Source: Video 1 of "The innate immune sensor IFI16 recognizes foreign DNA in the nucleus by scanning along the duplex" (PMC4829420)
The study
The authors use bulk biochemical assays and single-molecule fluorescence imaging, with purified components and no cells, to ask how the human innate immune sensor IFI16 assembles on double-stranded DNA and how it might tell foreign DNA from host DNA.

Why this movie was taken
It belongs to the experiments that track individual IFI16 molecules on DNA. Purified IFI16 labelled with the dye Cy5 (1 nM; about one dye per protein) is the bright signal. It is on phage lambda DNA (48.5 kbp), stretched and attached to a coated coverslip through biotin at both ends. The buffer contains 300 mM KCl and the flow is off. Imaging is near-TIRF with an EMCCD camera. The DNA was stained only at the end of measurements, so it should not be visible; its direction in the frame is not stated. Single small grey-scale panel, played at 5x acceleration. A printed counter runs from 0 to 119, probably seconds (unit not printed). No scale bar is given.

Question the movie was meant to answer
How does a single IFI16 molecule behave while bound to DNA, and does its position change over time?

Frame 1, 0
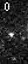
IFI16 is a human sensor that detects double-stranded DNA in the nucleus and cytoplasm. Structural work shows that its two HIN domains grip the sugar-phosphate backbone, largely by charge and with little regard for sequence, while its pyrin domain binds other IFI16 molecules. In bulk assays, pyrin contacts let the protein build cooperative filaments on DNA, and assembly favours long exposed duplexes. Host DNA is mostly wrapped in nucleosomes, so the way IFI16 molecules find one another on DNA could matter for telling foreign from self. A bound molecule might stay where it lands, hop off and rebind, or slide along the backbone.

Here the protein is dilute, and 300 mM KCl should screen the charge contacts, probably loosening its grip and disfavouring assembly. With no flow and no ATP-driven motor in IFI16, any movement should be thermal.

At clock 0, one IFI16-Cy5 particle is held still enough to give a compact, bright spot; freely diffusing protein would blur into background. It is probably bound to the unstained lambda DNA, though sticking to the coverslip is not excluded. One frame cannot separate a monomer from a small cluster, and the fainter patches nearby are too close to noise to call protein.

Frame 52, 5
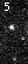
IFI16 is moving along a line while staying bound, as expected for one-dimensional diffusion on DNA. Within the first second the bright particle slips over one and a half spot widths toward and just past the level of its nearer faint neighbour. It turns back by 1.8, returns by 2.2, and then travels about three and a half widths the other way, well past its starting point, by clock 5. Sideways jitter is only about a tenth of a width, so the DNA probably runs along the line of travel. Reversals fit thermal wandering better than directed transport.

The backbone looks alike at every step, so the HIN domains can probably shift their charge contacts from phosphate to phosphate without letting go. Very short hops would look the same at this resolution.

The two fainter signals recur in place, which corrects my earlier reading of them as near noise: they are probably immobile Cy5-labelled particles. Their stillness rules out stage drift as the cause, and the mobility argues against the bright particle being stuck to the coverslip.

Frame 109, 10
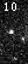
IFI16 keeps scanning back and forth without letting go. The bright particle reverses by about a width several times before clock 7, then slips nearly two widths away from its immobile neighbours within a second. It lingers near that farthest point until about 9.5, shifting by fractions of a width, and then slides back over one and a half widths to end nearer the neighbours than at clock 5. Small and large steps in both directions, with almost no sideways movement, are what thermal diffusion along one DNA produces, so the brief lingering need not mark a preferred sequence.

The particle stays on the same line throughout, which argues against release into solution and recapture elsewhere, though short hops remain possible. There is no scale bar. A companion movie, in which flow stretches a lambda DNA over roughly forty spot widths, suggests about 0.35 µm or 1.2 kb per width if the optics match, so the larger moves cover about 2 kb. A single binding event could therefore search far more duplex than the protein's own footprint. If so, sliding could let IFI16 molecules meet on long, bare DNA; nucleosomes would probably obstruct it, but neither is tested here.

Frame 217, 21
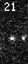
IFI16 stays bound and keeps diffusing, now over a longer stretch of DNA. The particle drifts one and a half spot widths toward its immobile neighbour's level until 13, then moves about four widths away by 16. From 16 to 20 it does not rest: it swings about two widths in and out twice. It then crosses over four widths toward the neighbour's level within about one second, ending level with it at 21. Sideways movement remains slight, so this is still one track.

Random walks produce both the swings and the long excursion. The excursion is made of several successive steps, as continuous sliding or many short hops would give; 300 mM KCl would favour hopping, since higher salt shifts proteins from sliding toward hopping in simulations (PMC8041311). At the guessed scale it spans about 5 kb, and the steps suggest a diffusion coefficient near 0.1 µm²/s, within the 0.001–1 µm²/s range of other DNA-binding proteins (PMC8041311).

IFI16 turns back at 16 and 20 from nearly the same farthest point it reached near 8. That may be chance, or something may limit the track there, such as a place where the DNA is fixed to the surface. IFI16 ends level with one immobile particle but well off to its side, so they have not met. Its brightness shows no lasting rise, giving no sign of assembly.

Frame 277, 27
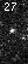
IFI16 stays bound and diffuses back over DNA it crossed before clock 21. The particle first slips just past the level of its immobile neighbour, most clearly at 23, moves over two spot widths away by 24, returns almost two widths to just past that level at 26, then moves away again by nearly three widths at 27. It travels roughly twelve spot widths in small steps but nets little more than two. That redundancy is the cost of thermal search: the protein rescans the same sites many times and covers new duplex slowly.

A fixed protein carried by swaying DNA is a poor alternative, because a molecule tethered at both ends should usually sway more sideways than lengthwise. Here sideways jitter is only about a tenth of a spot width, so even small steps along the track are real. At the guessed scale mobility is about 0.07 µm²/s, not clearly different from before. The neighbour flickers in place, and IFI16 shows no lasting brightening that would suggest assembly.

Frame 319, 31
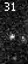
IFI16 keeps diffusing in both directions while bound, retracing DNA it has already scanned. The particle slips one and a half spot widths toward the level of its immobile neighbour by clock 28 and reverses. It then moves about three widths away by late 29, before returning nearly three and a half widths, roughly 4 kb at the guessed scale, to end about half a width short of that level at 31.

Runs of this length are common in a random walk, so they need neither a motor nor attraction to the neighbour, which stays well off to the side, probably off this DNA. Sideways wander remains slight. Mobility is about 0.1 µm²/s at the guessed scale, within the scatter expected from so short an interval, so contact with the backbone need not have changed.

IFI16 looks spread and dimmer at 28, then elongated along the track late in 29, perhaps from movement during the exposure, though camera noise could do the same. Its brightness shows no lasting gain, so there is still no sign of a second molecule joining.

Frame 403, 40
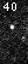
IFI16 makes large moves along its track and then stops abruptly while staying bound. It moves over three and a half spot widths away from the level of its immobile neighbour within a second, returns about two widths by 34, moves out again and comes to a halt late in 34. From then to 40 it stays at one point to within a few hundredths of a width.

The stop is far too still for chance: at its earlier mobility IFI16 should wander two to three spot widths in this time, and no out-and-back moves appear between samples. The slight sideways sway, seen while it moved, also falls, to only a few hundredths of a width. If the HIN domains had simply gripped the backbone more tightly, the protein should still sway with its DNA. Losing both movements suggests instead that the protein, or the DNA beneath it, touched the coverslip and was held there; a sequence preference is less likely but untested.

Its brightness shows no lasting gain, so a joining Cy5-labelled partner does not explain the stop.

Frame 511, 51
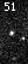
IFI16 holds its pause until 48 and then slides again, so the stop was reversible. The particle stays within a few hundredths of a spot width of one point from late 34 to mid 48, nearly 14 counter units and far too long for the free diffusion seen earlier. It then leaves without hesitation, sliding over three widths in under two units to reach its immobile neighbour's level at 50, and it has already turned back by one and a half widths at 51.

Escape without loss from the track shows that the hold was a temporary extra contact. Sideways sway stays suppressed throughout the hold and returns as soon as movement resumes, which favours a brief touch of protein or DNA to the coverslip over a tighter grip by the HIN domains, because a tighter grip should leave the DNA free to sway. IFI16 gains no brightness during the pause, so a labelled partner joining and leaving is unlikely. The neighbour looks brighter at 51 but stays put, probably just flicker.

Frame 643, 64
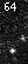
IFI16 makes its longest run so far while staying bound, then lingers on a stretch of DNA it has not visited before. The particle first wanders about two spot widths out and back, moving away from its immobile neighbour's level until 56. It then slides six widths the other way in about two and a half units, passing that level at 57 and reaching about four widths beyond it by 60, roughly 7 kb at the guessed scale. The run is a chain of small, mostly same-direction steps, as sliding or many short hops would give; it is fast, but a random walk this mobile can still produce it by chance, so it needs no motor. A sideways shift of about a tenth of a width follows its progress, as expected if the DNA lies slightly tilted.

Passing the neighbour without delay supports that one being off this DNA. From 59 to 64 IFI16 is not held: it keeps shifting over about a width, many times more than in the earlier pause, but repeatedly turns back. Its sideways sway here is about half that seen in mid-track. Both would fit a DNA fixed to the surface just beyond this point, probably through its end or a surface contact, though the movie cannot show it. The fainter immobile particle lies about two widths further on and somewhat off the line; they remain separate, and IFI16 shows no lasting brightening.

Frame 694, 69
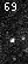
IFI16 leaves the far stretch and diffuses back over DNA it had just crossed, so the lingering before 64 did not hold it. It moves over one spot width toward its immobile neighbour's level by 65, goes back almost as far as before by late 66, then slides just over three widths in the next two and a half units. It stops gaining ground at 69, about half a width short of that level, after a net three widths, roughly 3.5 kb at the guessed scale.

The reversal fits thermal wandering. Turning back again at the same far limit, as at 60 and 62, adds to the impression that the track ends or is fixed near there. Mobility here is about 0.05 µm²/s, somewhat below earlier intervals but within the scatter of so short a stretch, so it gives no sign that the HIN domains grip differently; short hops could also contribute.

The fainter immobile particle lies about two-thirds of a width off the line of travel, so it is perhaps not on this DNA. IFI16 gains no lasting brightness, giving no sign of assembly.

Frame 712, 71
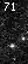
IFI16 turns around and slides back over DNA it crossed on its way in, so it passes the same sites yet again without letting go. The particle is almost still at first, then moves away from its immobile neighbour's level in successive steps during 69–70. It covers about two spot widths, roughly 2.5 kb at the guessed scale, before drifting back about a third of a width by 71.

Here the particle appears at intermediate points, each step shorter than its own spot width, as expected for continuous sliding or many short hops. A single long jump through solution fits this run poorly. The gradual start and reversal need no motor.

These steps give about 0.08 µm²/s, in line with the earlier intervals, so there is no sign of a looser or tighter grip by the HIN domains. Sideways movement stays slight, and without lasting brightening there is still no sign of a labelled partner joining.

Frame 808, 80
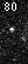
IFI16 slides back across several kilobases to the stretch of DNA it explored before clock 51, again without visibly letting go. It does not go straight: it first moves away from its immobile neighbour's level by about a spot width at 72, swings two widths toward it by 74, slips back as far by 75 and returns by late 75. After hovering about a width from that level until 77, it crosses it late in 77 and ends nearly three widths beyond at 80. The net move is about five widths, or roughly 6 kb at the guessed scale.

The swings before 76 show that the protein was fully mobile from the start, so the backbone offered no unusual friction. Even the one-way run that follows needs no motor. These steps give about 0.09 µm²/s, like earlier intervals.

IFI16 again passes its immobile neighbour without delay, which fits that one lying off this DNA. It is now within a width of its earlier pause site, so whether it stops there again bears on site preference. It shows no lasting brightening, so no sign of assembly.

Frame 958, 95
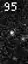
IFI16 stays bound but wanders over a short stretch of DNA without getting anywhere. The particle turns about ten times, moving one to two spot widths each way, so it travels over twenty widths yet stays within two and a half, about 3 kb at the guessed scale.

The individual steps give about 0.04 µm²/s, somewhat below earlier intervals, and successive moves tend to cancel. A random walk at the earlier mobility can stay this local for fifteen units now and then, so this is weak evidence for more friction between the HIN domains and the backbone. It is certainly not a hold like the one at 34–48, because both the movement along the track and the sideways sway continue.

IFI16 comes within a fraction of a width of its earlier pause site at 85 but turns away without stopping, so nothing yet suggests a strong site preference. The particle looks uneven and dimmer in 93 but is compact again by 95, so this is probably noise rather than a second molecule.

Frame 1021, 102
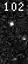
IFI16 ranges widely again without leaving the DNA, so the local wandering before 95 was temporary and probably a run of cancelling steps. The particle moves about two spot widths away from its immobile neighbour's level by 96, then slides three widths back to end almost level with it at 98. It reverses again, backs off briefly at 100, and then covers over three widths in under two units to 102, about 4 kb at the guessed scale.

These steps give about 0.1 µm²/s, as in the first half-minute, so the HIN domains probably have not lastingly changed their grip. The reversals fit thermal wandering; short hops remain possible.

The last run carries IFI16 straight through its 34–48 pause site without a stop, which argues against a strong site preference there. It ends at about the same farthest point where it turned back near 8, 16, 20 and 32. Sideways movement stays slight, and brightness shows no lasting gain, so there is still no sign of a labelled partner joining.

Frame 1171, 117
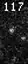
IFI16 stays bound and keeps diffusing near one end of its range, turning back repeatedly. The particle moves over two and a half spot widths toward its immobile neighbour's level by 103, goes back as far by 105, and makes a smaller excursion before returning to the same farthest point at 108. It then moves three and a half widths toward the neighbour by 112, returns about three by 116 and starts inward again by 117.

These steps give about 0.06 µm²/s at the guessed scale, so mobility has not fallen. IFI16 crosses its 34–48 pause site many times here and never stays there for more than about half a unit. That argues strongly against a trapping sequence and fits the earlier stop being a chance surface contact. It turns back at the same outer limit at 105 and 108, as it did before, and its sideways sway near that limit is about half that in mid-track. The DNA is therefore probably fixed close to there, by its biotin or another surface contact.

At 116–117 the particle is dimmer and uneven, probably noise or dye flicker; it has not been released. Binding for nearly two minutes in 300 mM KCl means the HIN domains keep enough contact to scan the same kilobases repeatedly, still with no sign of a labelled partner joining.

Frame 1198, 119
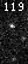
IFI16 ends the movie still bound and still diffusing. The particle slips about half a spot width toward its immobile neighbour's level, moves over a width back, returns slightly, and moves on by another width and a half to its usual outer limit at 119. It ends just inside that limit, a net of about one and a half widths from 117, or nearly 2 kb at the guessed scale. It is compact and brighter again, so the dimming at 117 was noise or dye flicker, not the start of release.

These steps give about 0.05 µm²/s, within the scatter of so short an interval around the overall 0.06–0.1.

Over about two minutes, this IFI16 particle has scanned and rescanned roughly 10 kb on one track, with one clear stop. Binding therefore outlasts the movie. It has also faded gradually by about 30% since the start, without one clear bleaching step, so neither one dye nor several can be proved. Sliding, perhaps with short hops, could help molecules meet on bare DNA, but the movie shows no such meeting, no lasting brightening and no nucleosomes.

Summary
IFI16 is a DNA sensor whose HIN domains grip the sugar-phosphate backbone, while its pyrin domain contacts other IFI16 molecules. Here one IFI16-Cy5 particle stays on one line for all 119 counter units, probably seconds, and wanders back and forth along it. Two fainter particles stay fixed, which excludes stage drift. The particle reverses many times, often within a second. It stops abruptly at one point from late 34 to mid 48, then moves again at once. It runs six spot widths from 56 to 58, wanders at the far end of its range until 66, and is back in the first stretch by 80. It moves locally at 80–95, then ranges widely again, and ends at 119 still bound and moving. Its range is about eight and a half spot widths, roughly 10 kb if a width is 0.35 µm, and its mobility is about 0.06–0.1 µm²/s apart from the stop. Thermal diffusion explains this without a motor: the HIN domains probably shift between similar backbone contacts, rescanning the same DNA. The particle never lastingly brightens, so assembly is not seen.

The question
Partly. The movie clearly shows that a bound IFI16 particle changes position: frames 0, 27, 64, 80 and 119 place it at different points on one line, beside a fixed neighbour. Movement in both directions with little sideways wander fits one-dimensional diffusion, and binding outlasts the movie. The long moves at 20–21, 56–58 and 69–70 pass through intermediate points, which favours sliding, but short hops remain possible. The movie does not show that the particle is a single molecule: it fades gradually by about 30% with no single clear bleaching step. The DNA itself is invisible. One particle cannot give typical mobility or lifetime, and encounters, assembly and discrimination of foreign DNA are not tested.

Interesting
1. IFI16 stops for nearly 14 units from 34 to 48 and then escapes. Its sideways sway falls together with its movement along the track, so the protein or DNA probably touched the coverslip; a tighter HIN grip alone should leave the DNA swaying. I am sure the stop is real and fairly confident of this cause, since many later crossings of that point did not stop. Many particles on oriented DNA, with changed surface coating, would test it.

2. IFI16 turns back again and again at nearly the same outer limit, near 8, 16, 20, 32, 102, 105, 108 and 119, and lingers before turning at the opposite limit at 59–66. Its sideways sway is about half as large near both limits as in mid-track. The DNA is probably fixed to the surface at or near both, so the track may be only a segment of the lambda DNA. My confidence is moderate, because a free random walk would rarely stay so confined but one track cannot exclude it. Staining the DNA afterwards would show its ends.

3. The two immobile particles stay dim and fixed while the bright one moves. They are probably stuck to the surface; being dimmer, they are unlikely to be larger assemblies, though dark or bleached dyes could hide some. The moving particle is more than twice as bright as either, so it may carry more than one dye. My confidence is moderate. Staining the DNA would show whether the immobile ones lie on it, counting bleaching steps would size all three, and DNA-free coverslips would measure sticking.

